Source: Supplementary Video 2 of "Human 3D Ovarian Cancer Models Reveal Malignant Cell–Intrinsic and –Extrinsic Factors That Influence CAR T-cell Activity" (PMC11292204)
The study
The authors build human 3D cultures of high-grade serous ovarian cancer cells, with or without primary omental fibroblasts, add CAR T cells (engineered T cells that recognise a surface antigen), and ask what affects CAR T-cell activity.

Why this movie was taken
It is one of a set of live recordings of CAR T cells in gels made with different cancer cell lines. Here G164 ovarian cancer cells and fibroblasts were cultured in a collagen gel for 14 days, then CAR T cells were added for about 3 days. The gel was cut into 350 µm slices, stained live and imaged by spinning-disk confocal at 37°C. Green: CAR T cells (they carry ZsGreen). Red: EpCAM antibody. Blue: fibronectin antibody (extracellular matrix). Fibroblasts have no label of their own. Which CAR was used is not stated for this movie. Single panel; the methods give one image every 30 s for 30 min; no clock is printed and some frames are repeated in the file. Scale bar 50 µm.

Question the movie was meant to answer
Where are the CAR T cells in this gel, and how does each behave over time (static, wobbling in place or migrating)?

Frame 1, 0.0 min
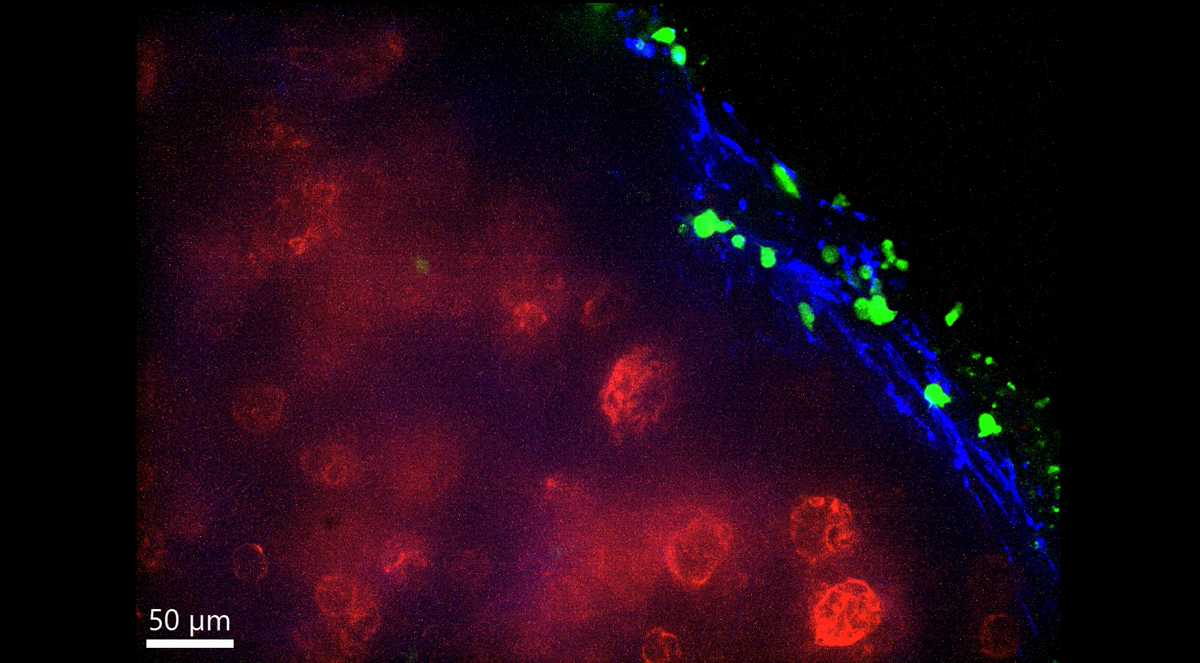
This gel is a small model of ovarian tumour and stroma. G164 cancer cells grow as EpCAM-bearing clusters, some 30–40 µm across, each probably several cells joined together. Fibroblasts, unlabelled here, are the likely main source of the fibronectin, which cells assemble into fibrils by pulling on it through integrins. CAR T cells must crawl through this matrix to touch a target, since killing requires contact. In other 3D matrices, T cells move by amoeboid crawling and can be guided or held back by dense, aligned fibres. The recording asks which T cells here are static, wobbling or migrating.

About three days after they were added, the CAR T cells remain almost entirely at the gel margin, in and just outside a band of fibronectin fibrils running mostly parallel to the edge. The nearest distinct EpCAM clusters lie tens of micrometres deeper, and only two faint ZsGreen spots, of uncertain identity, sit among them, one at the very edge of the field. The EpCAM antibody reached those deep clusters, so poor antibody penetration alone is unlikely to explain why dense fibronectin is confined to the rim. Many T cells are rounded or clumped; a few are elongated, including one lined up with the fibrils, a shape compatible with crawling. Small ZsGreen fragments outside the band may be remnants of dead T cells. A single frame cannot show whether the band blocks entry or simply holds the cells.

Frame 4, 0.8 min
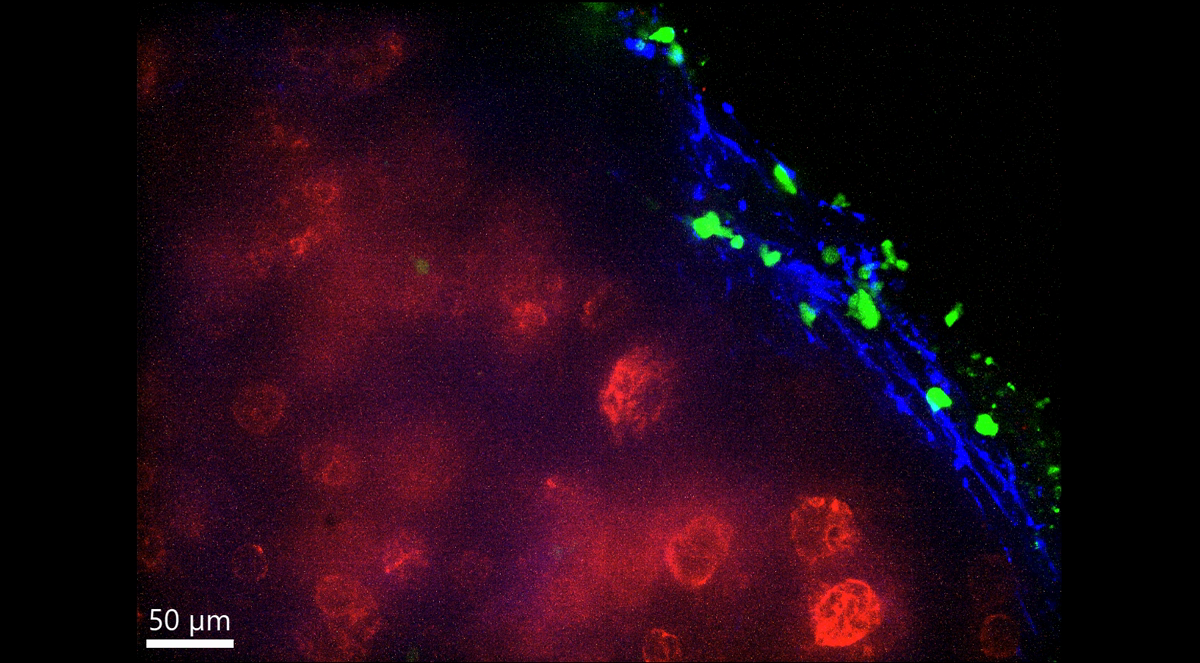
Several CAR T cells are alive and actively reshaping, but none makes clear headway toward the cancer clusters, so this first interval looks more like wobbling than migration. In the middle of the fibronectin band, the largest clump goes from a broad, side-by-side form to a compact oblique one, mostly in the first step, while fibrils around it hold still. A nearby pear-shaped cell loses its narrow tip and becomes two-lobed, and the clump at the inner edge extends a lobe toward its small neighbour. The bright cell lying on the fibrils rounds up and shifts only a micron or two along them.

Such shape changes within a minute probably reflect actomyosin contraction and brief protrusions that find no lasting traction, or T cells held by one another; cells moving through the focal plane could contribute. The elongated cell aligned with the fibrils barely moves, so its shape alone is weak evidence of crawling. The fragments outside the band also stay put, consistent with dead remnants.

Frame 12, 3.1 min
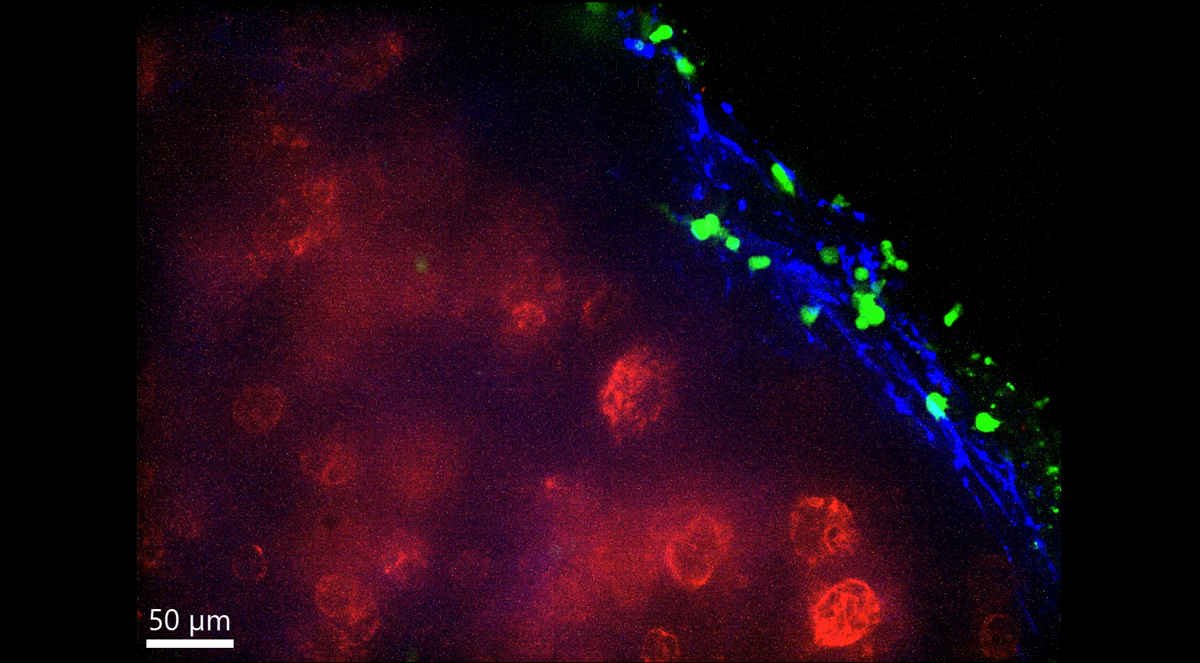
A few CAR T cells now begin to change position, but along the fibronectin rim or back toward it, and not toward the cancer clusters. The formerly two-lobed cell draws out into a capsule and moves about 6–7 µm along the band's inner side, toward the inner-edge clump, mostly in the first minute. At the far upper end of the rim, the lower cell of a pair stays nearly still, then lengthens and slips roughly 7 µm along the edge in the last step. This stop-and-go pattern fits amoeboid crawling, in which traction or a passable gap is found only intermittently; passive slippage remains possible over such short distances.

The bright cell on the fibrils creeps about 4 µm along them, whereas the elongated aligned cell stays put. The large mid-band clump lengthens, then bulges into several lobes without leaving, so it is still wobbling. A dim ZsGreen body becomes clearer on the deeper side of the inner-edge clump, at first about 10 µm inside the fibronectin and clearly apart from the clump, then stretching toward it. That gap makes a separate, partly out-of-focus CAR T cell likelier than a protrusion. It moves outward, so it is not entry, but it suggests a cell can lie just inside the band.

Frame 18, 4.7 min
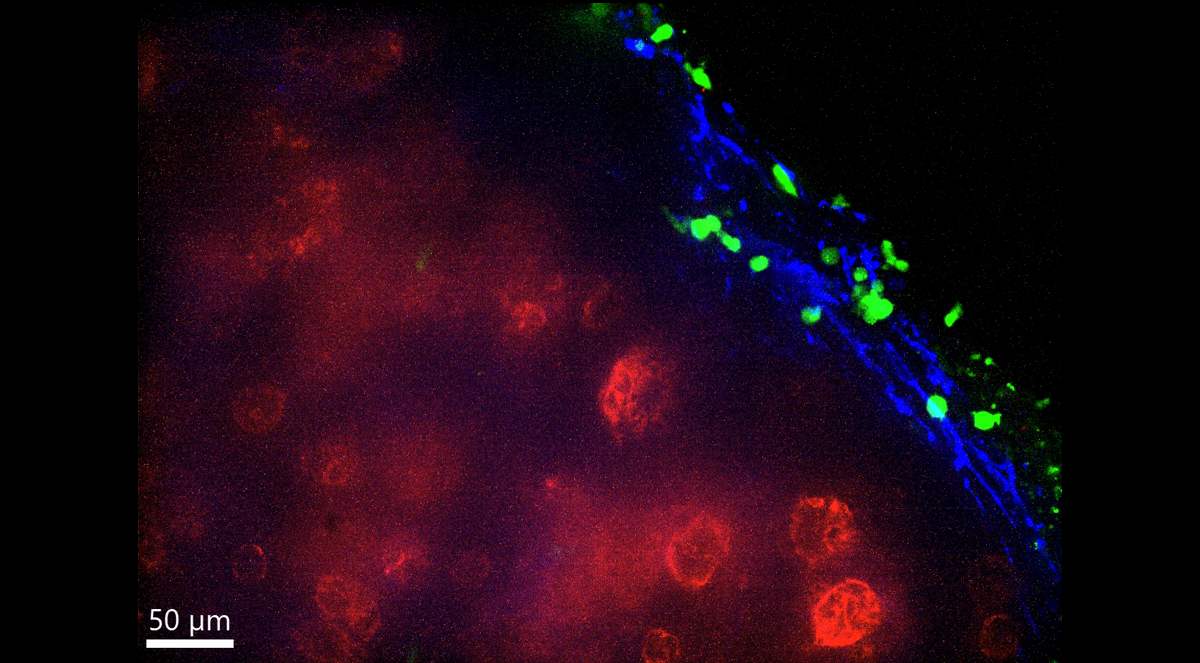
The clearest migrating CAR T cell is the lower one of the pair at the far upper rim: it advances about 10 µm further along the gel edge, mostly in one burst midway through the interval. It becomes angular during that burst, then pointed at its leading side. A second advance in the same direction, with active reshaping, makes passive slippage less likely and suggests crawling guided along the margin.

The capsule-shaped cell has instead stopped and rounded up, so its earlier run was brief. Its small neighbour lengthens until it touches the inner-edge clump, probably through T cell–T cell contact. On the clump's deeper side, the dim, separate cell is stretched to roughly 20 µm and its leading end now meets the clump, so it is rejoining cells at the rim. A second dim body becomes distinct on the clump's outer side in the last step.

The mid-band clump swings its main mass outward in the last step but stays anchored, and the bright cell on the fibrils rounds without travelling. The elongated aligned cell remains static. Deep among the cancer clusters, the faint ZsGreen spot appears to stretch by a few micrometres, hinting at a live, out-of-focus T cell, though the signal is too weak to be sure.

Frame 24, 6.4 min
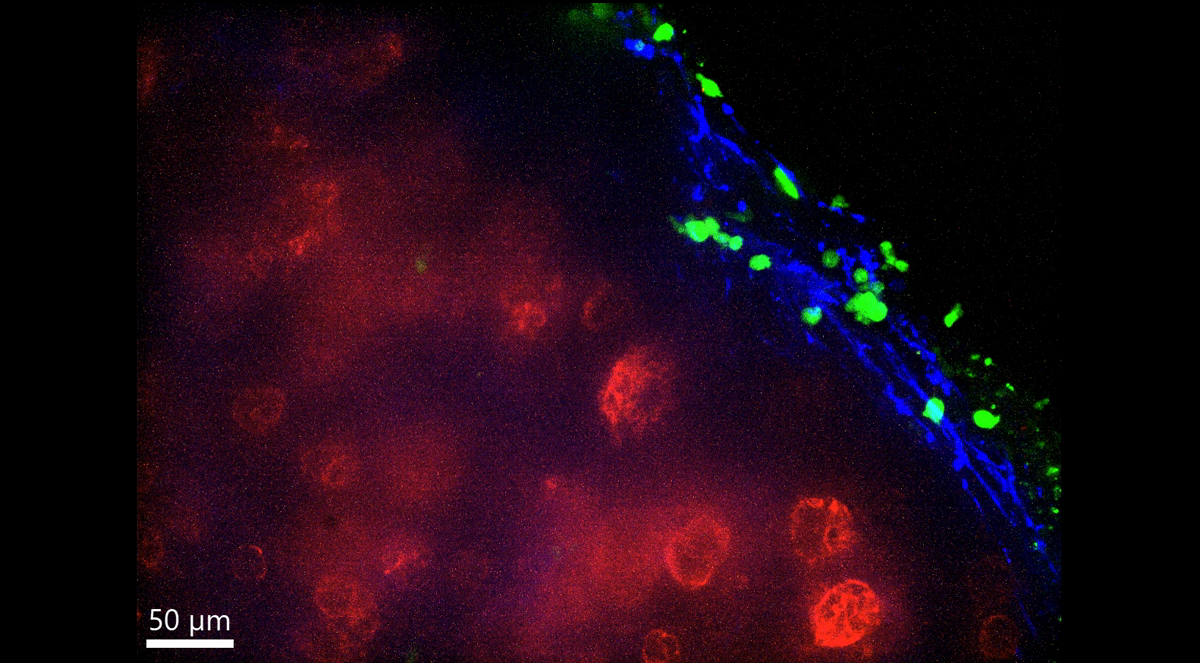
The lower CAR T cell of the far-upper pair makes a third advance in the same direction, roughly 8 µm along the gel margin, which strengthens the case for active, guided crawling. It draws out as it moves, with a narrow trailing tip, then shortens and pauses for the last part of the interval. That sequence is compatible with protrusion followed by rear contraction. It still skirts the fibronectin band without turning inward.

A second cell also travels. The dim ZsGreen body on the outer side of the inner-edge clump moves about 10 µm away from it, along the band, at 5–6 µm/min. Its separation from the clump argues against a protrusion and for a crawling CAR T cell just outside the focal plane. On the clump's deeper side, the cell that had reached it shortens against it. The clump's small neighbour stretches into a beaded link while keeping contact.

The mid-band clump swings back by about 5 µm, broadening and pushing out lobes again; this reversal marks it as wobbling, probably because adhesion or crowding holds it. The former capsule-shaped cell and the elongated aligned cell stay essentially in place. The deep faint spot now looks compact again, consistent with a shape-changing T cell, but too dim to confirm entry.

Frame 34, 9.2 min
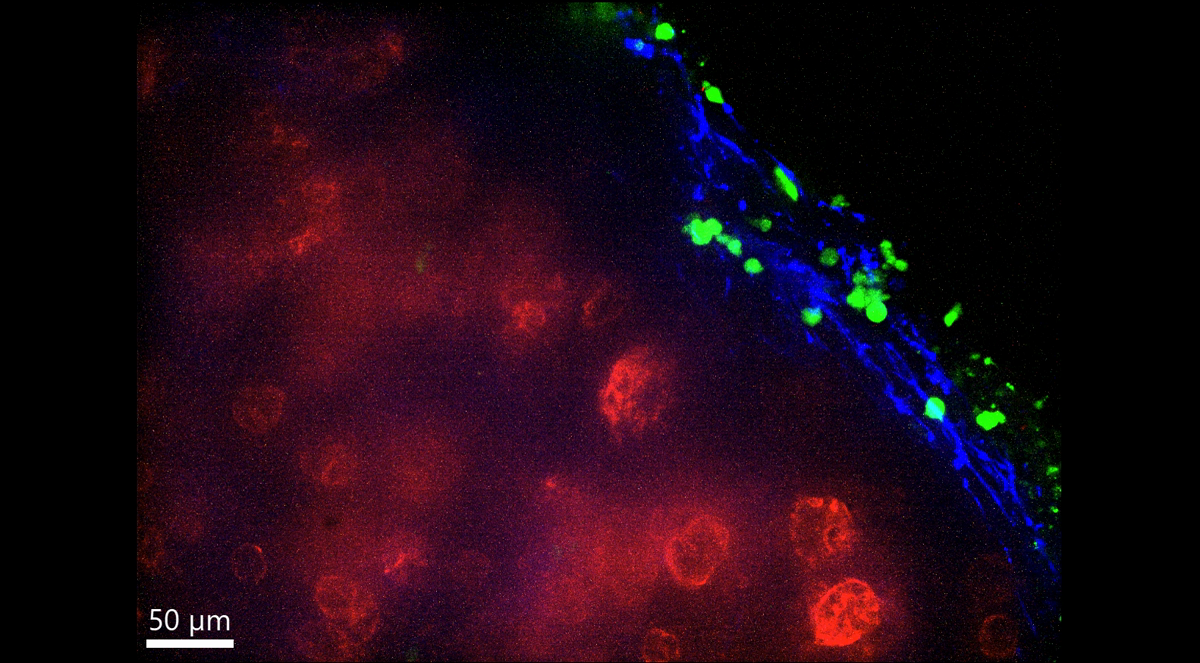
The dim CAR T cell beyond the inner-edge clump now makes the longest run of the interval, about 13 µm further along the band and away from the clump. It stays visible throughout, first as a thin, irregular streak and then as a brighter, rounder body, so it is probably rising into focus as it crawls. Its path runs lengthwise within the rim and brings it no closer to the cancer clusters. The dim cell on the clump's deeper side, by contrast, is drawn fully into the clump.

The lower cell of the far-upper pair creeps about 5 µm further along the margin, without its earlier bursts, which supports persistent guided crawling. The rounded former capsule-shaped cell restarts late, moving 4–5 µm toward the inner-edge clump's beaded neighbour.

The mid-band clump now resolves into several cells: one becomes a distinct sphere and hardly moves, while those beside it bulge, spread inward, then pull back. Its earlier "swings" may therefore have been individual cells reshaping, probably while held together by T cell–T cell contacts. The elongated aligned cell remains static. The deep faint spot looks stretched again, but remains too dim to establish a CAR T cell among the clusters.

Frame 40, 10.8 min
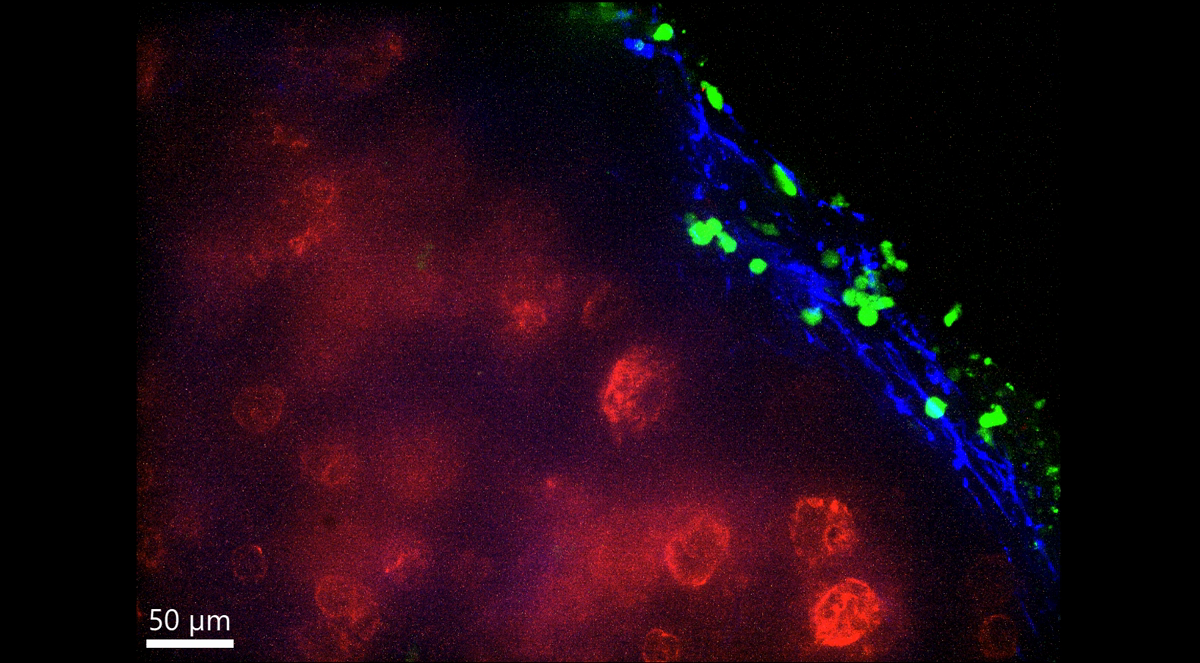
CAR T cells mostly probe and reshape over this interval, and the two that had travelled furthest both stop. The lower cell of the far-upper pair briefly points away from the gel, then realigns along the margin having advanced only a micron or so. This pause fits stop-and-go crawling, perhaps while the cell searches for traction. The dim cell beyond the inner-edge clump advances about 4 µm more, completing a run of some 26 µm since 4.7 min, then stretches to nearly 20 µm and begins to edge back. It is somewhat dimmer but still plain.

The former capsule-shaped cell slips back about 3 µm, undoing much of its last move. The clump's beaded neighbour first stretches, then shortens and is drawn against the clump, probably through T cell–T cell adhesion. The mid-band sphere shifts up to 8 µm inward and partly returns while staying round. Lobes from adjoining cells spread beside it, so it was probably pushed or pulled.

Among the outer bodies, the largest, whose outline had already been changing, gains a dim lower lobe, so living CAR T cells probably lie among the debris. The elongated aligned cell remains static, and entry is still unproven.

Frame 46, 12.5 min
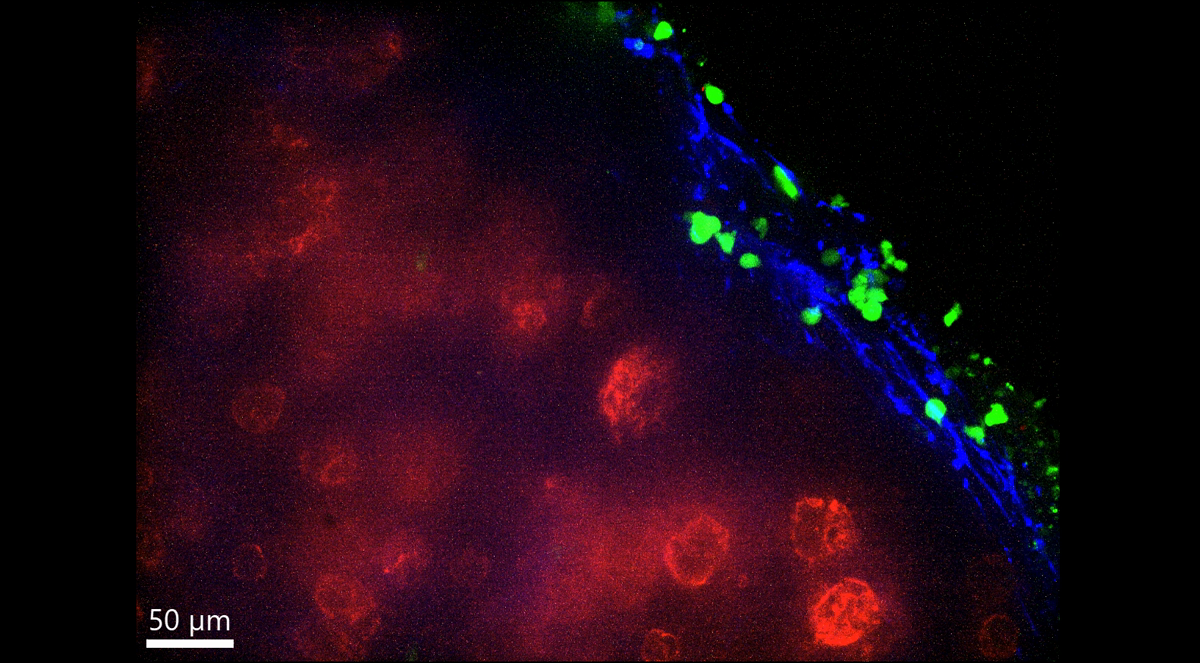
A CAR T cell now appears to be moving inward from the outer debris, though only as far as the fibronectin band. The dim lower part of the largest outer body brightens and separates, then sits about 7 µm closer, at the outer fibrils. That body therefore probably comprised at least two cells, one alive and motile, although movement into focus may contribute.

The former capsule-shaped cell reverses again, travelling 5–6 µm toward the inner-edge clump and broadening late. Its repeated back-and-forth resembles local searching more than directed migration. The clump's lobes merge into a compact mass while its neighbour becomes triangular, probably under contractile tension at their contact. The dim cell beyond them shortens, rounds up and drifts back about 4 µm, so its long run ends in a small reversal.

The mid-band cells pull in their side lobes and pack together without leaving. The far-upper migrant rounds up and stays put, extending its pause; the elongated aligned cell remains static. The deep faint spot compacts again, but entry is still unproven.

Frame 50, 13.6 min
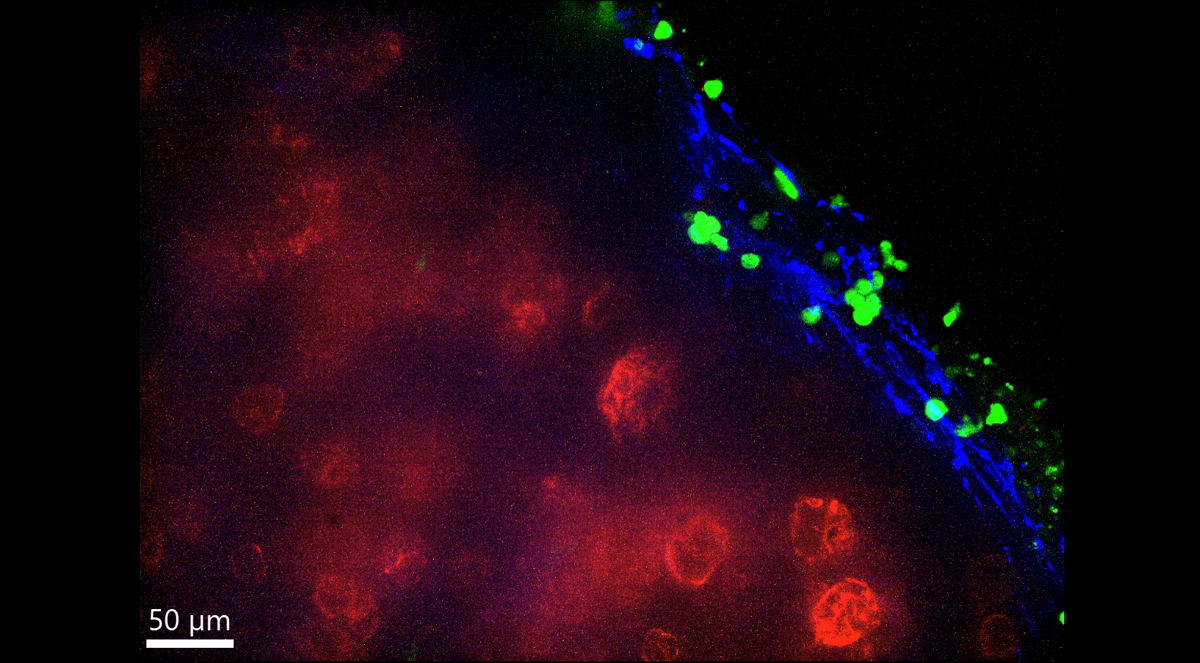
The CAR T cell that came in from the outer debris keeps reshaping at the fibronectin band. In the last step it changes from a compact body to a dimmer, irregular, drawn-out form reaching about 5 µm further among the outer fibrils. This supports a live cell probing the matrix, perhaps squeezing between fibrils and partly leaving focus, but it has not crossed the band.

The far-upper migrant ends its pause, becoming angular and shifting about 4 µm along the margin toward its former partner, so it still follows the edge. The triangular neighbour of the inner-edge clump first becomes capsule-shaped, then pulls tight against it as the clump's rounded lobes reappear, consistent with adhesion plus contraction. The mid-band cells separate into clearer rounded lobes and the basal sphere shifts about 3–4 µm inward, yet the group stays together, still wobbling.

The former capsule-shaped cell, the bright cell on the fibrils and the elongated aligned cell are nearly static. No CAR T cell visibly approaches the EpCAM clusters.

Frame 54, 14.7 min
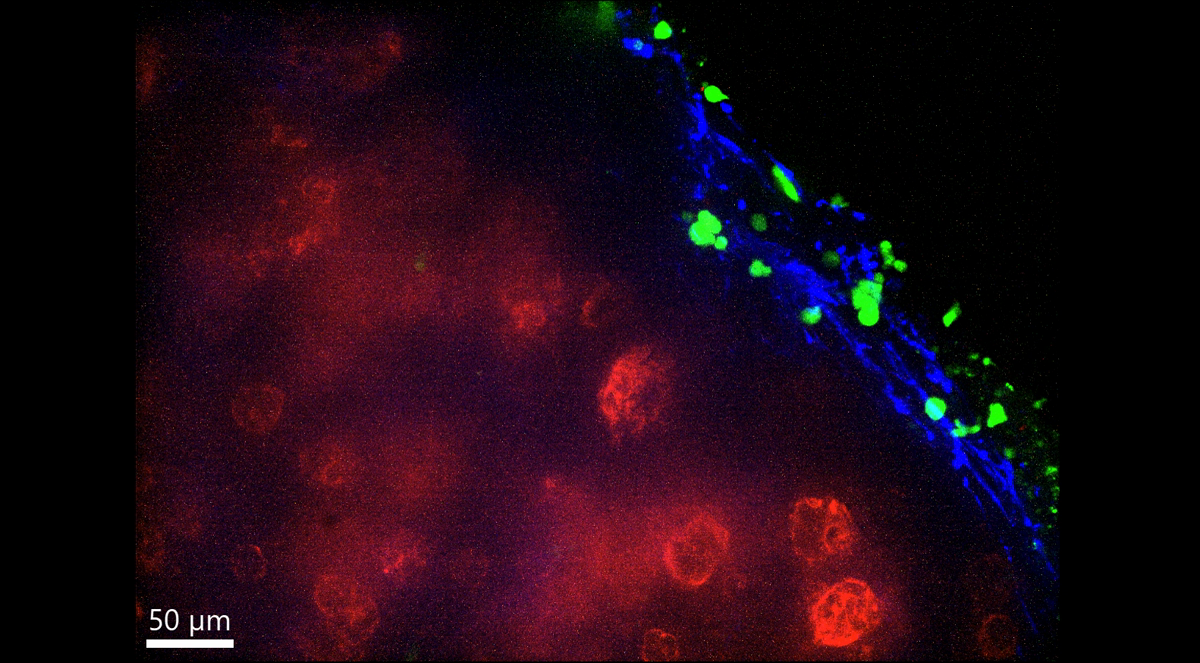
Two CAR T cells reverse course along the rim, so crawling continues but stays exploratory. The former capsule-shaped cell leaves the inner-edge clump and moves about 6–7 µm back along the band's inner side, stretching first, then forming lobes with one pointing toward the denser fibrils. The far-upper migrant resumes its original direction, advancing 3–4 µm away from its former partner. It gains a pointed front and a small trailing knob, a polarised shape that fits amoeboid crawling, with the knob perhaps a uropod. Alternating forward and backward movement has also been recorded for CD8 T cells held between closely spaced fibres in human ovarian tumour stroma (PMC4600956).

The cell from the outer debris brightens where it meets the outer fibrils while a narrow extension trails outward. This suggests its body is pressing into the matrix, though refocusing could contribute, and it has still not crossed.

The mid-band cells retract their side lobes and stack tightly, still wobbling together. The clump's neighbour rounds up without detaching. The elongated aligned cell does not travel but lengthens by about 3 µm, so it too is probably alive. The bright cell on the fibrils remains static, and the deep faint spot is compact again; entry remains unproven.

